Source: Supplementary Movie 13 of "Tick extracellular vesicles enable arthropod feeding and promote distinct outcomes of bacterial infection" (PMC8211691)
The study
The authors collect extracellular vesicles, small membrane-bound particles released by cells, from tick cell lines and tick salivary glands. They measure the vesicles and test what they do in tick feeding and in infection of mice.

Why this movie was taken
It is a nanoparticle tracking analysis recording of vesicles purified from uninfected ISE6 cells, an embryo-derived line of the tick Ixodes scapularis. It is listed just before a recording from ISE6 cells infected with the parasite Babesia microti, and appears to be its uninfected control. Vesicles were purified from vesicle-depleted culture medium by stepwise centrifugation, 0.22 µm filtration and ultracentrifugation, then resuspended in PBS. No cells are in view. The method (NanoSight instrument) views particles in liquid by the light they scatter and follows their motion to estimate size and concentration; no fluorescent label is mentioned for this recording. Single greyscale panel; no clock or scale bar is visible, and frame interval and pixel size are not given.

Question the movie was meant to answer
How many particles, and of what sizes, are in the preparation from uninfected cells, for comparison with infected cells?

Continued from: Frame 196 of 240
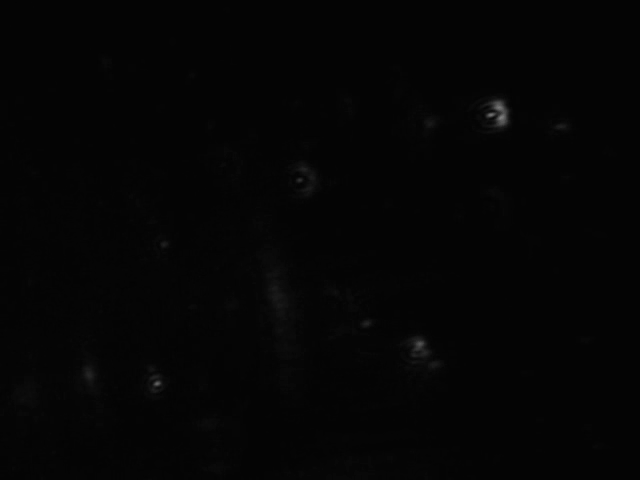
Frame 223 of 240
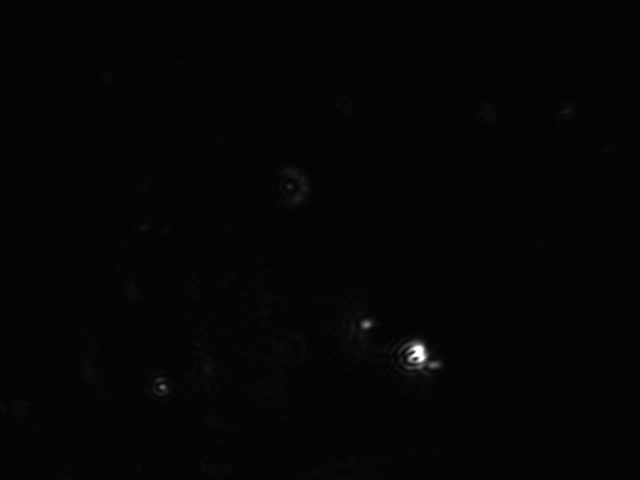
The vesicles show uneven mobility over this interval, as a mixture of sizes would, although one stretch of track cannot size any of them. The dim upper particle of the left group moved up and left by several of its own widths, and the far upper right one climbed. On the way, a still dimmer vesicle crossed very close to that left-hand particle about halfway through, then separated to its right. The sharper, brighter image continues up and left, so the two were probably not exchanged, but a tracker could easily swap them. The central right particle and the lower member of the lower right pair ended almost where they began. Those two may be larger clusters or hindered near a surface, but the lower member moved freely around frame 162, so permanent attachment is unlikely.

The pair stays resolved while brightness passes back and forth: first the lower member dominates, then the upper, then both are strong, and finally the upper flares. Two scatterers with separate fluctuations explain this better than fusion.

The ringed particle moved left and down as its ring widened slightly, probably a small change in depth. The upper right ringed particle faded, flared and faded again while shifting slightly left, so its present dimness is not loss.

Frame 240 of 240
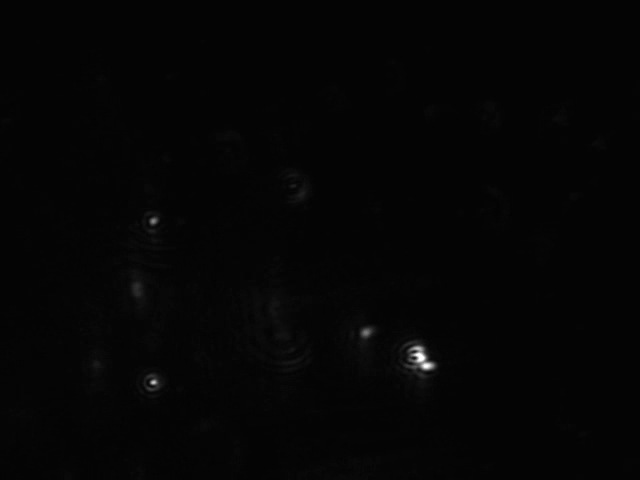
The vesicles or clusters end the recording still diffusing separately, in directions too mixed for one shared current: the upper left, hazy left and far left particles step right, but the lowest left one steps left and up. The central right particle and the lower member of the lower right pair, slow until frame 223, now move down and left respectively, so my suggestion that a surface hinders them looks weaker.

That leftward shift narrows the pair's gap a little until their images nearly touch, yet both remain resolved. They have stayed within a few image widths of each other since about frame 150, but freely diffusing neighbours could do that by chance, and nothing shows fusion. Beside the central patch, a second ringed particle becomes sharp around frames 225-230 where faint rings had shown before, so that haze holds at least two out-of-focus scatterers. The central right particle almost vanishes and returns near its track, and the upper right ringed one flares and fades again.

With no visible merging or clear loss, the vesicle population appears stable over this short recording. It holds few bright scatterers, though, and smaller vesicles may be undetected, so single-frame counts would mislead. Reliable comparison with infected cells needs many tracks, pooled recordings and identical settings.

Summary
ISE6 tick cells shed membrane-bound vesicles; here, purified vesicles are suspended in PBS without cells. Water molecules jostle them, smaller ones diffusing faster, so tracks can yield size. From frame 1 the suspension was sparse. By frame 29 the particles were clearly diffusing, and over the whole recording their mean squared displacement grew nearly in proportion to time. Scattering changed far faster than position, manyfold within one frame (78–79, 115–116, 186–187), and different particles flickered almost independently throughout, so overall laser power is not the cause and flicker does not mean vesicle growth or loss. A fringed central scatterer repeatedly vanished and returned near one place; a second ringed one beside it became sharp around frames 225–230.

At the lower right, two particles halved their gap by frame 162, then stayed within about 17–25 pixels and resolved to frame 240 without visibly merging. Around frames 205–215 a dim vesicle crossed the upper left particle and separated again. After about frame 60 most focused particles shifted left, on average some 20 pixels, while the central right and upper lower-right ones moved right. A slow, uneven current could underlie part of this.

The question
Partly answered. The movie shows a sparse preparation: about nine particles can be followed through most of it, with several hazy or ringed ones beyond focus. That is below the 20–60 particles per field recommended for this method (PMC3760643). Single frames undercount because the same particles fade and return: the upper left one is bright at 115, dim at 168 and bright again at 240. The sharpest particles differ about twofold in diffusion, a modest size spread.

No nanometre sizes or particles per millilitre can be given, because frame interval, pixel size and sampled volume are unknown. Another recording of uninfected ISE6 vesicles from the same study (Supplementary Movie 10) holds several times more particles, which diffuse about eight times faster per frame. If settings matched, the objects here would be about eight times larger, too large for the 0.22 µm filter and therefore probably clusters formed afterwards; ISE6 exosomes measured 30–200 nm by cryo-electron microscopy (PMC5754134). Small vesicles may simply be too dim at this setting. The infected recording (Supplementary Movie 14) is also dominated by a few bright, slow scatterers and glare at one edge, so this pair of movies cannot support a difference in number or size.

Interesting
First, slow diffusion goes with rapid, independent flicker, and some images change their lobes and fringes between frames. Movie 10's faster particles flicker less. Irregular clusters turning in the beam would explain all of this, whereas a shorter frame interval would make both motion and flicker look slower; fine laser interference remains an alternative. Confidence in clusters is moderate. Silica beads of known size under identical settings, plus cryo-electron microscopy of the vesicles, would test it.

Second, the lower right pair approached and stayed close. Weak adhesion, perhaps through surface proteins, might matter for vesicle docking, but their steps were nearly uncorrelated, and freely diffusing particles starting this close would stay as near in roughly a quarter of cases. Confidence in adhesion is very low. Mixing vesicles labelled with two dyes, diluting them, and tracking many pairs in three dimensions would test it.

Third, mobility was uneven: the upper left particle diffused about twice as fast as the central right one in every third of the recording or nearly so, which suggests a real difference in size or shape. Confidence is moderate, because currents and surface contact also affect motion. Longer drift-corrected tracks, size fractionation, and detergent treatment to distinguish membrane vesicles from protein aggregates would help.

